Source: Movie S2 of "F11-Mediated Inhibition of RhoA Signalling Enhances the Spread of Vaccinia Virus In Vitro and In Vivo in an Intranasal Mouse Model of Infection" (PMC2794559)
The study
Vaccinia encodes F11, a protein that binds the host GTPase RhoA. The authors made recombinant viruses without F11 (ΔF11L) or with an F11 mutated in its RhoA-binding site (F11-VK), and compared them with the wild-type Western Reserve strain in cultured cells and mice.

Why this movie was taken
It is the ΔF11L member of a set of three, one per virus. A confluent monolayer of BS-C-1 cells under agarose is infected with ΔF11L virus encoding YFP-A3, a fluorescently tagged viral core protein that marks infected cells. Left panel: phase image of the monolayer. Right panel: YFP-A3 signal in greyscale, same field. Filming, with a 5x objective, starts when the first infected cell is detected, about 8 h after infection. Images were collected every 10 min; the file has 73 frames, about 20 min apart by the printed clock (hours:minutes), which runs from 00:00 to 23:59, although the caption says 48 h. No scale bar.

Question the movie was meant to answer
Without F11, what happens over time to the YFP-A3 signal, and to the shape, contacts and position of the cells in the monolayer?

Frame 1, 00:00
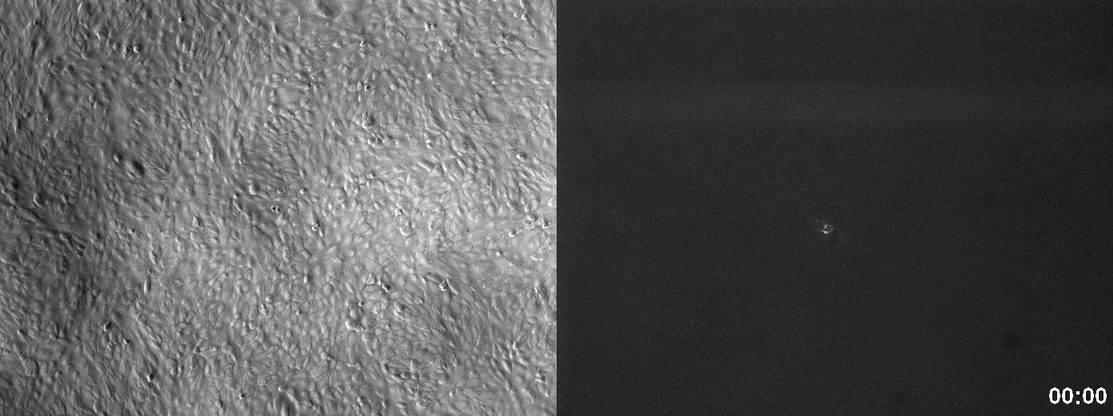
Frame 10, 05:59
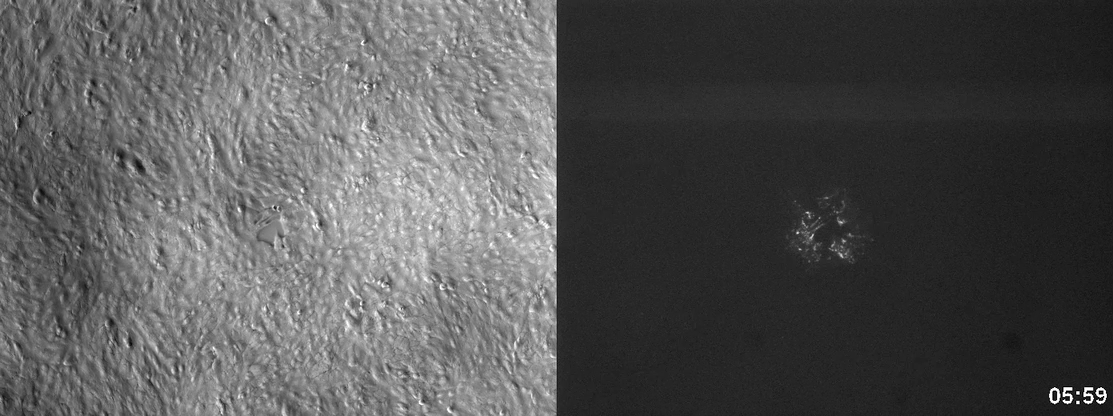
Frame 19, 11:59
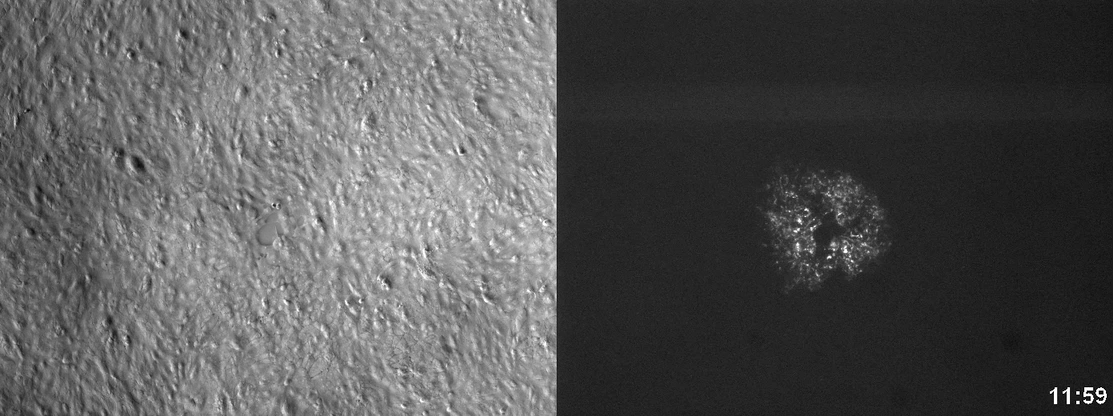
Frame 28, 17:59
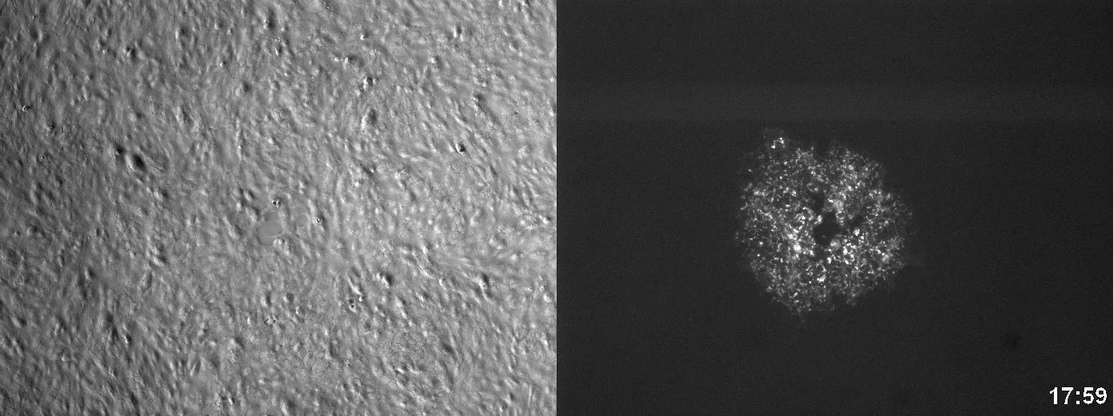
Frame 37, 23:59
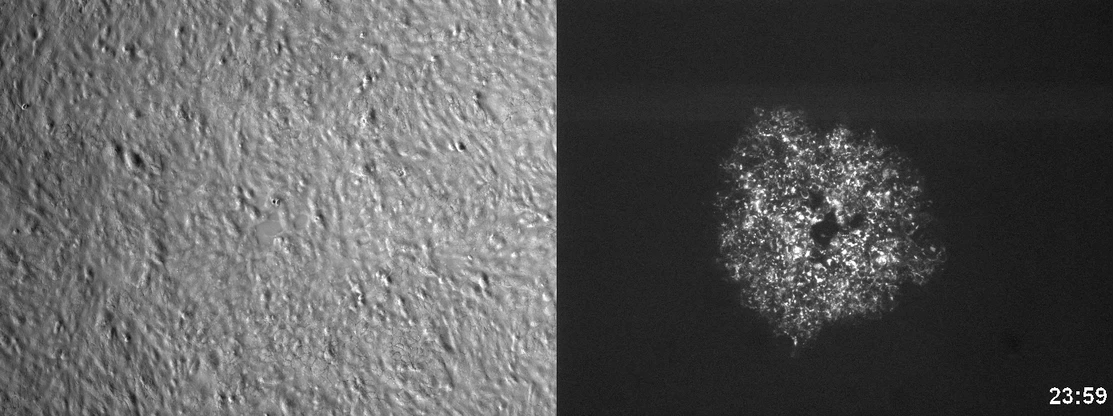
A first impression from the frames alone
The founder's original site becomes a gap, but later infected cells of similar infection age open no comparable gap. Seen: the gap opens from about 2.7 h at almost exactly the founder's starting position, while the founder's bright cluster slides to one side and ends on the rim. Cells recruited later are YFP-A3 positive for tens of hours without a similar retraction. Inference: gap opening is not simply a matter of infection age or of missing F11. The founder may have received more virus, lacked infected neighbours on all sides (a mismatch in tension between infected and uninfected cells), or been unusual beforehand (dividing, dying or weakly attached). Established: in other work F11 promotes infected-cell contraction and loss of adhesion, so an early retraction without it needs another driver.

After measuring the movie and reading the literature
Bare gap opens beside first infected cell
In one plaque of vaccinia lacking F11, one lasting bare patch opens at the edge of the first infected cell within about two hours of filming and only two much smaller patches appear later; the paper already reports loss of cell contacts at the first infection site, and the other two viruses also clear cells there.

The cause cannot be tested here: there is one plaque of vaccinia lacking F11, filmed from after YFP-A3 appeared. What can be seen is that a genuine bare patch forms at the founding infection site. Phase shows a smooth surface with sharp borders, YFP-A3 inside it is near background early on, and the stage moved at most 1 pixel in six hours.

The first reader's account needs three corrections. The gap opens sooner: visible at 80-100 min and measurable at 110 min, not 2.7 h. It does not open under the founder's centre but on its flank, at the border with a neighbour already YFP-positive; the founder then shifts away by about 0.4 of its width. And later gaps exist: two, each roughly a tenth to a fifth of the founder gap's fluorescence area. The contrast is one of size. Most growth is over by about 6.5 h in the close-up, but other measures drift upward later, so I do not insist on a strict plateau.

A whole-field search for flat patches found only the founder gap from frame 7 to 73 in the ΔF11L movie, with none in its uninfected surround. It would miss gaps as small as the two later ones. The same search found bare patches away from the plaques in the wild-type and F11-VK fields, which counts against infection as a necessary cause.

All three plaques clear near their founder. Wild-type has a small clearing at time zero; F11-VK opens one by about three hours. In both, later holes are as large as or larger than the first. Restriction of large gaps to the founder site is thus seen in one of three plaques.

My preferred reading is a weak adhesion loss that needs no F11: the first border to fail lets sheet tension part two cells, after which less tension remains. Tension is inferred. A local weak spot remains a serious rival, because debris lies beside the founder and all three gaps cluster near it. Division, death and imaging artefact are not supported. In HeLa and U-2 OS cells, virus without F11 does not induce contraction.

The paper already states 'some loss of cell-cell adhesion at the initial site of infection' for ΔF11L, and Fig. 4A shows the patch. Its Discussion does not explain it. What remains is timing, flank position and two small later gaps in one plaque. Filming more ΔF11L founders from before YFP appears would decide whether the founder is special.

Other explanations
(1) Local weak spot or chance, about 0.3. A refractile doublet (probably debris) lies beside the founder from frame 1, all 3 gaps cluster near it, and distant bare patches exist in the other two fields. AGAINST: 3 of 3 founders show clearing, and the uninfected ΔF11L field shows no persistent large patch. Phase texture at the founder is not low (94th percentile), a crude test that the doublet inflates.
(2) Higher input or more advanced infection in the founder, about 0.1. Input unknown; neighbours are positive within 40 min, so YFP timing differs little among the first cells.
(3) Founder division or death, under 0.05: none seen and its YFP cluster persists.
(4) Imaging artefact, under 0.02: drift and dark-cell explanations fail.
(5) F11-type contraction by another route: ΔF11L does not induce it in HeLa or U-2 OS cells; not excluded for a single BS-C-1 cell.

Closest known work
PMC2794559 (source; opened, Results passages, Discussion, Methods, Figs 3-5) is the nearest: same gap, stated in one clause and shown in Fig. 4A. Left as new: only opening time, flank position and the two small later gaps, in one plaque.
PMC5425256 (opened, passages): F11 drives RhoC-ROCK contraction; ΔF11L-infected HeLa/U-2 OS cells do not contract. Single-cell contraction, not monolayer gaps.
PMC13469578 (opened, abstract and introduction): model of spontaneous persistent holes in monolayers, with holes reported in MDCK sheets on soft gels and not at high friction; no virus.
PMC3709573 and PMC3187608 (search abstracts only): rapid vaccinia plaque spread, no gaps.

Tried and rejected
First hole finder mixed edge notches with interior holes; its replacement still lists margin bays, so interior positions were checked by eye. First founder tracker locked onto the clock; redone with the clock masked. S5 texture areas below about 60 px are noise. A dark patch at (200,176) is not a gap: its YFP rises to 40-57. Debris tracking after frame 25 failed. Phase texture as a test for a thin founder site was uninformative. My earlier statement that no uninfected control existed was wrong: the outer field serves as one and has now been searched.

